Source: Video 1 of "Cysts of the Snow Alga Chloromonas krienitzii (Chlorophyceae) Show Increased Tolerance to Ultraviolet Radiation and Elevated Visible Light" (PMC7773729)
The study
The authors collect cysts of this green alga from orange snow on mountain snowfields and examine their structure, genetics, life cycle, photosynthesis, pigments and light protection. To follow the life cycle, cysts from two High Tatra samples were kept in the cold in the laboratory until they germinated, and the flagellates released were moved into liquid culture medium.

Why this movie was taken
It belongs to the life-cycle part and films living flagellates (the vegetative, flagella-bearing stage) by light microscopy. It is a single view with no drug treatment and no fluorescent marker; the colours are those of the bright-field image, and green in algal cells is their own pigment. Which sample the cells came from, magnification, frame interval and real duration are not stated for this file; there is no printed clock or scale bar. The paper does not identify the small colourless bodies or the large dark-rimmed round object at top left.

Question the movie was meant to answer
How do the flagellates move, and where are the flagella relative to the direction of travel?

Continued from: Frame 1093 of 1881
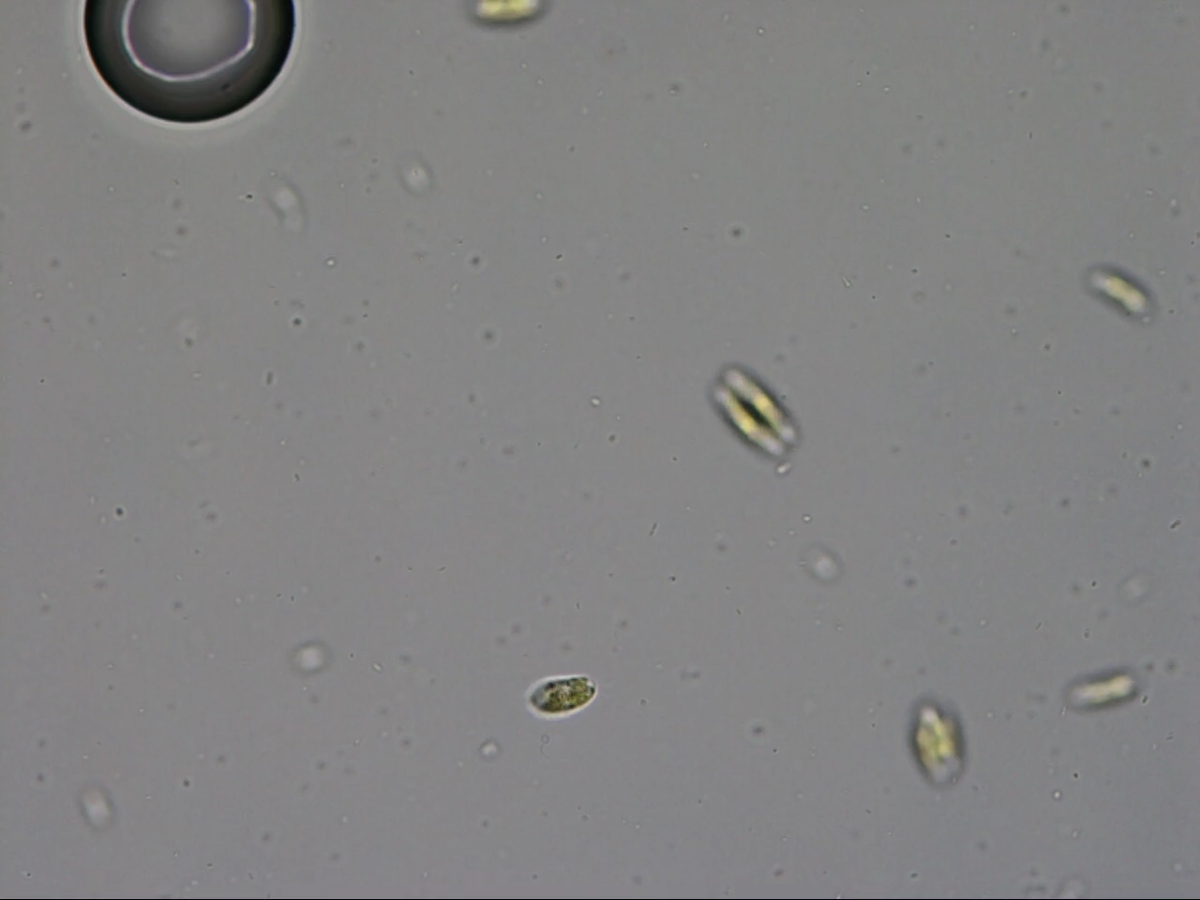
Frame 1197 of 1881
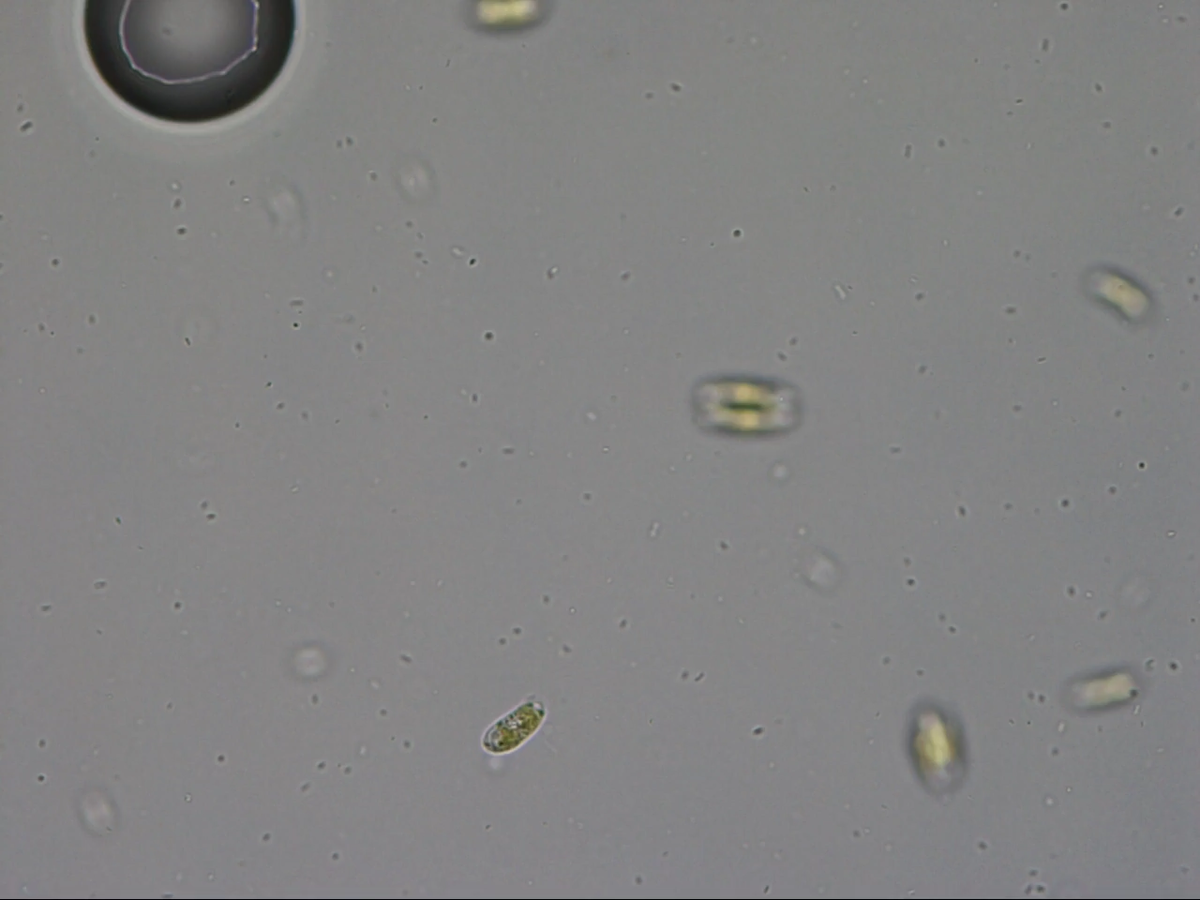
The swimming flagellate has reversed its habitual turning sense and slowed, so the swing at the end of the last interval was a real change of course. It advances nearly one body length with the same end in front, at roughly half its earlier pace, while its axis turns a further 25–30 degrees, now in the same sense as the joined pair. The pair does not slow in the same way, so uneven recording does not explain the change. The push of the flagella has probably weakened and shifted in balance, or the cell has rolled half over, which would flip the bend without changing the beat; some movement toward or away from the viewer could also shorten its steps. In *Chlamydomonas*, the two flagella differ in their calcium response (PMC11098555), which lets the cell switch steering.

A short thread leaves the trailing pole and another lies beside it later, which agrees with flagella behind, but their beat is not resolved. The pale body near the leading end was already there, so it is not a flagellum.

The pair pivots about 40 degrees in its own sense, so its torque persists. The other algal cells stay put.

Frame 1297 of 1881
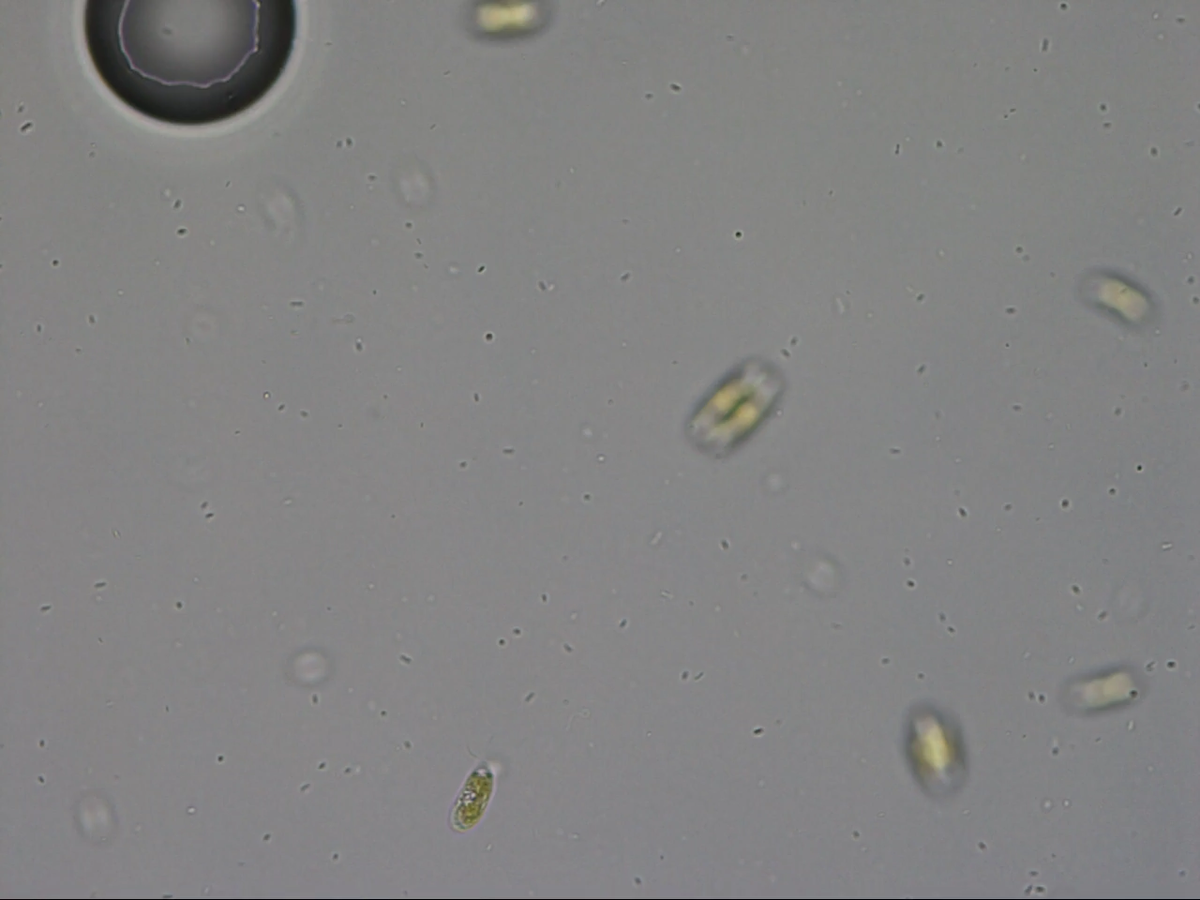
The swimming flagellate keeps moving with both flagella behind. It advances about one and a third body lengths with the same end in front and regains much of its earlier pace. As the trailing pole comes into sharper view, it shows a narrow, clear tip from which two fine threads splay backward. Two flagella from one pole mark the anatomical anterior, so the cell is swimming tail-first. A separate pale body lies against this pole at the end and is not part of the cell. The stroke is still not resolved. In *Chlamydomonas*, a symmetric waveform drives reverse swimming (PMC11621555), and collision with glass can also set off backing away (PMC6208428). Either might act here, perhaps helped by microscope light or warmth, but these are guesses.

The cell turns about 25–30 degrees more in its new sense, then runs straight, so the imbalance in its thrust has probably eased.

The pair pivots almost 50 degrees in its own sense, so its torque persists. The other algal cells stay put.

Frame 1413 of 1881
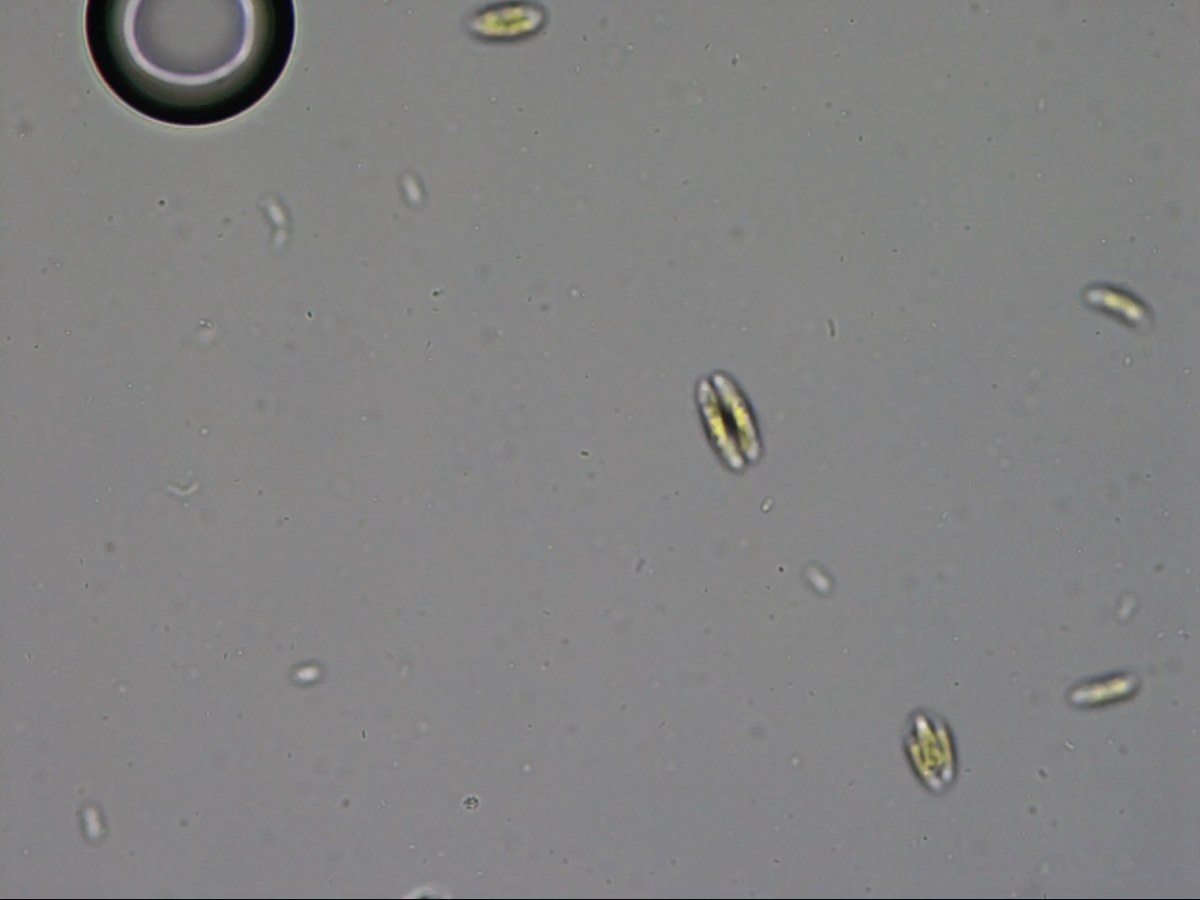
The swimming flagellate keeps the same end in front and leaves the field on a nearly straight course, so its sideways imbalance stays small and its thrust sustained. The pale body beside its trailing pole is left behind and drifts slowly after it, perhaps in its wake, so it was a separate particle. The narrow, clear tip of that pole stays with the cell until it reaches the border, so it is the cell's own anterior end, and the threads splayed from it at the start were its flagella. Flagella-behind swimming is therefore shown for this cell, though not how the flagella beat. At the end only a faint blurred trace remains at the border.

The joined pair pivots about 75 degrees in its own sense. Refocusing shows two slender, complete cells with clear poles and no visible wall around them, which weakens the idea of daughters still enclosed; a thin wall could be missed. In contrast, the packed group shows several pigmented strips within one shared outline, favouring unreleased daughters. The pair's flagella are not resolved.

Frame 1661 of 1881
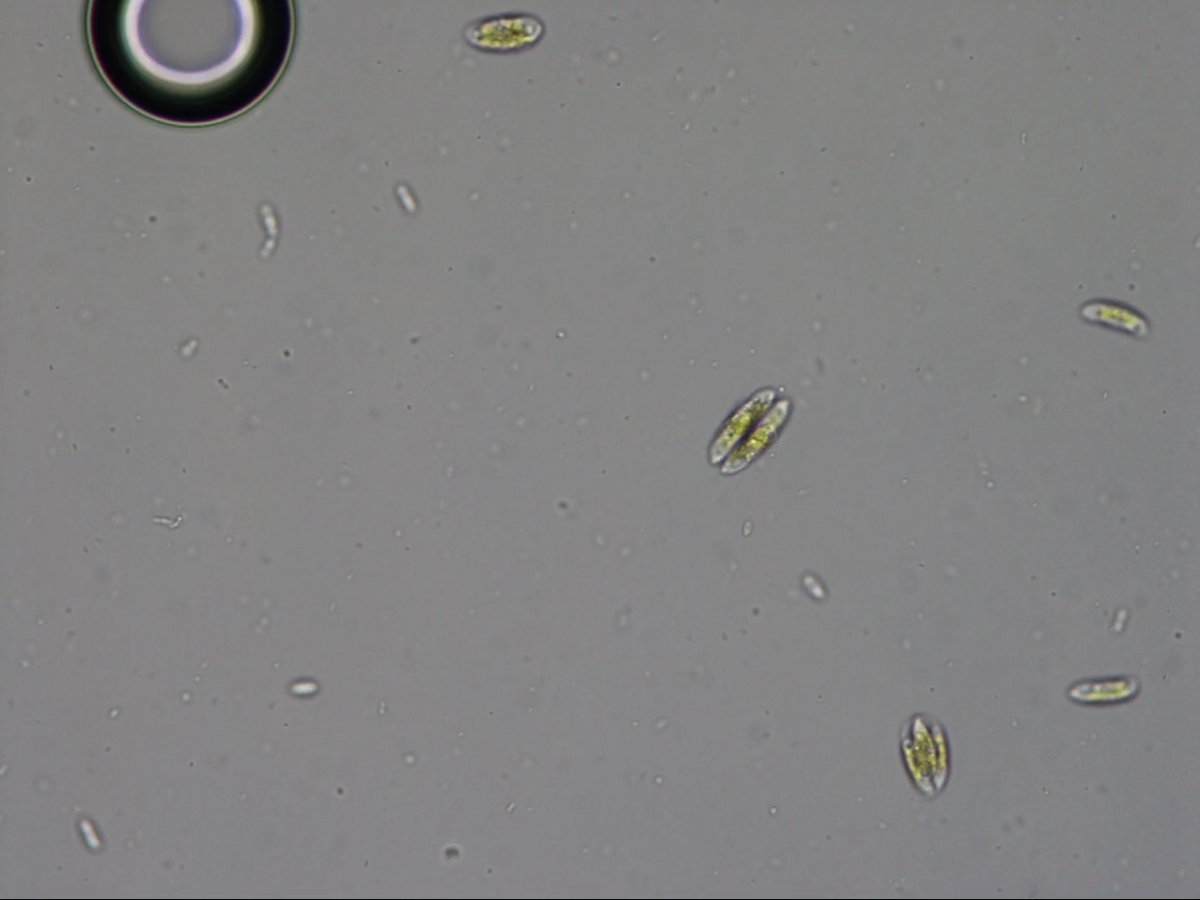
The joined pair keeps spinning after the swimmer has gone, so its torque does not depend on flow from that cell. It pivots about 120 degrees in its usual sense.

The pair's centre also shifts by about a quarter of a body length, but this is part of a small circle it has traced all along. The pair turns about a point that lies on the midline of one of its cells and that has stayed fixed to within a few hundredths of a body length, while one single cell and the packed group have drifted. The inner cell is therefore probably stuck to the glass near its middle, and its partner is carried round it. The pair always creeps away from the end where the threads were seen, so here too the flagella trail. Thrust from them on the outer cell would give the observed sense of spin.

Sharper focus shows granular chloroplasts and pale caps at both ends of each cell, so a pale end does not mark the anterior. A faint fan of threads again lies beyond the trailing end, beside the outer cell; none is clear at the other end. No common wall is evident, so mates or separated daughters both remain possible.

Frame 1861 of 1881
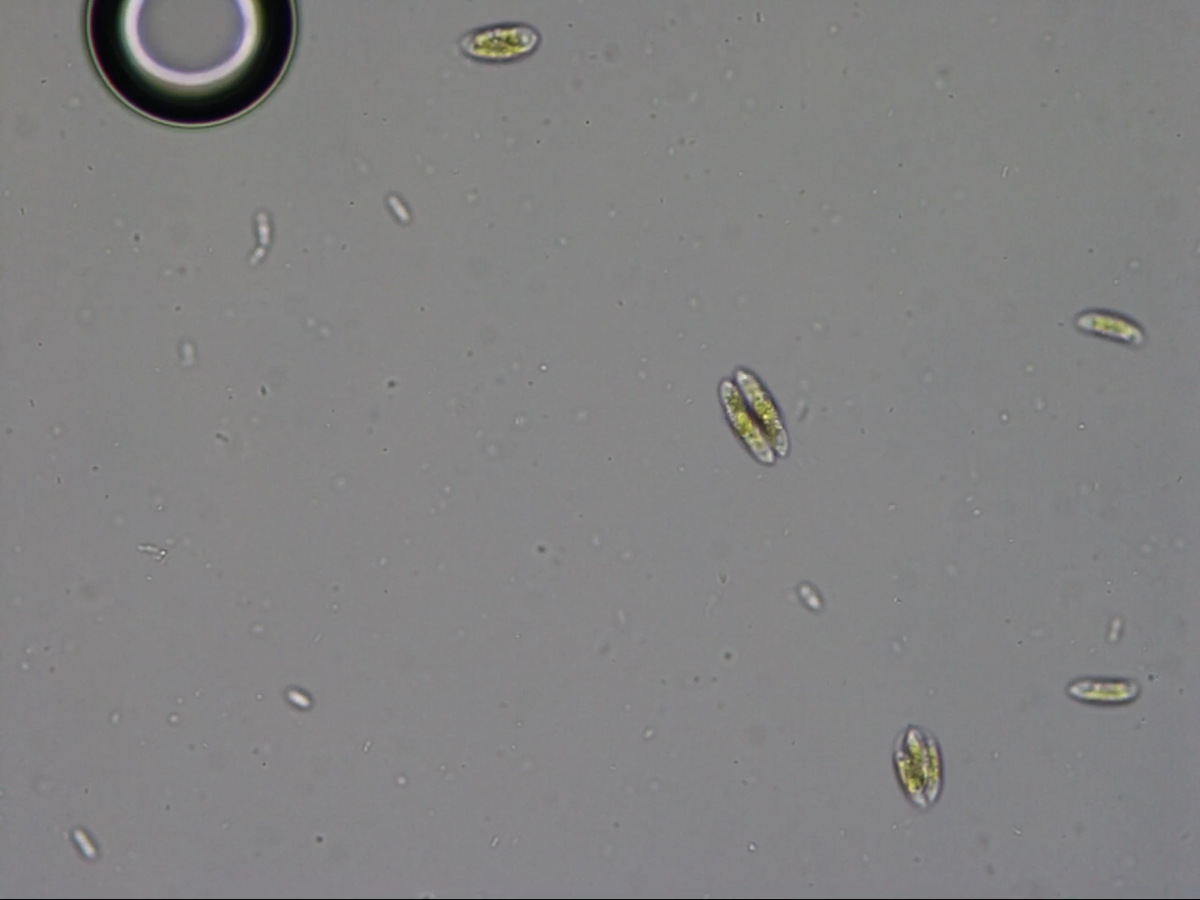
The joined pair is still driving itself around its anchor. It pivots about 65–70 degrees without reversing, and its centre moves along the same small circle as before while most neighbours drift about an eighth of a body length the other way. Midway it stalls almost completely although that drift goes on, so the stall is real. It comes at nearly the same heading as the two earlier stalls, once in each turn. A fixed obstacle, a patch of adhesion on the glass or a snagged flagellum would act like this; a change in beat alone would not be expected to recur at one heading. The pair then pulls free and turns at its usual pace.

Faint threads remain beyond its trailing end, as in the swimmer that left. The two cells stay aligned without sliding past each other, so their attachment holds under this torque. Neither fusion nor separation occurs, so mates or daughters remain undecided.

The single cell nearest the packed group keeps its place while its neighbours drift, so it probably adheres to the glass. The packed group releases no cells.

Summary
Vegetative flagellates of *C. krienitzii* turn flagellar beating into travel or spin; here chlorophyll dominates their pigment. One free cell swam steadily, at roughly a body length per 60–75 frames, always with the same rounded, clear-capped pole in front once focus revealed its poles (from about frame 661). From frame 249 it curved one way for more than a full circle by frame 833, most tightly between about frames 330 and 520, passing the joined pair near frame 585 without attaching. After an almost straight run it slowed to about half pace between frames 1053 and 1237 and reversed its turning sense; it then sped up, straightened and left by about frame 1413. Unequal flagellar thrust, perhaps with wall drag suppressing roll, probably bent its path. Two cells joined side by side pivoted in one sense throughout, making just over two turns without separating. They turned about a fixed point on the midline of one cell, so that cell is probably stuck to the glass, and they stalled at nearly the same heading in each turn (about frames 81–133, 921–977 and 1701–1781). The other single cells and the packed group only drifted and reoriented slightly, so bulk flow did not drive the movers. The file shows a new image only about every 24 frames, so joint pauses and surges come from the recording, and without a frame interval true speeds are unknown.

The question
The movie answers most of it. The free flagellate swims one-way along smooth curves (frames 81–1413) with its flagella behind. Threads leave its narrower trailing pole repeatedly between about frames 689 and 1321, with two diverging from that pole near frames 713, 949–973 and 1297–1317, and none is seen at the leading pole. The pair agrees: its threads stay at one end, and its centre creeps away from that end at every step of its small circle. This differs from the flagella-first breaststroke of *Chlamydomonas*, where reverse swimming with a symmetric waveform is transient (PMC11621555). The beat itself is not resolved, so pushing by undulation is inferred. The evidence comes from one free cell and one pair, so whether this is the species' habit or a response to the slide, light or warmth is open.

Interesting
1. The pair spins about one of its own cells. Adhesion of that cell, with the partner's trailing flagella pushing beside it, would explain the fixed pivot and the spin. Threads appear at only one end, but the inner cell's flagella were never identified, so a head-to-tail pair is not excluded. In *C. fukushimae*, mating gametes resemble vegetative cells, entwine flagella, shed their walls and round up (PMC7449499); neither cell rounds up here. Acetylated-tubulin staining would show the arrangement, and following pairs to fusion or separation would distinguish mates from daughters.

2. The swimmer goes backward for the whole time its poles are readable, and slows as it reverses its turn. A lasting symmetric waveform could drive this, with a switch in flagellar dominance or a half-roll flipping the bend. The backward travel and the slowing are clear, their causes unknown. Film flagella at high speed in shallow and deep chambers, varying light, temperature and calcium.

3. Few cells move. The single cells may have shed flagella, settled or been stressed by the slide, while the packed group, with several pigmented strips in one outline, probably holds unreleased daughters. Confidence is moderate for the group, low for the others. Stain flagella and walls, count motile cells over time, and follow the group until release.

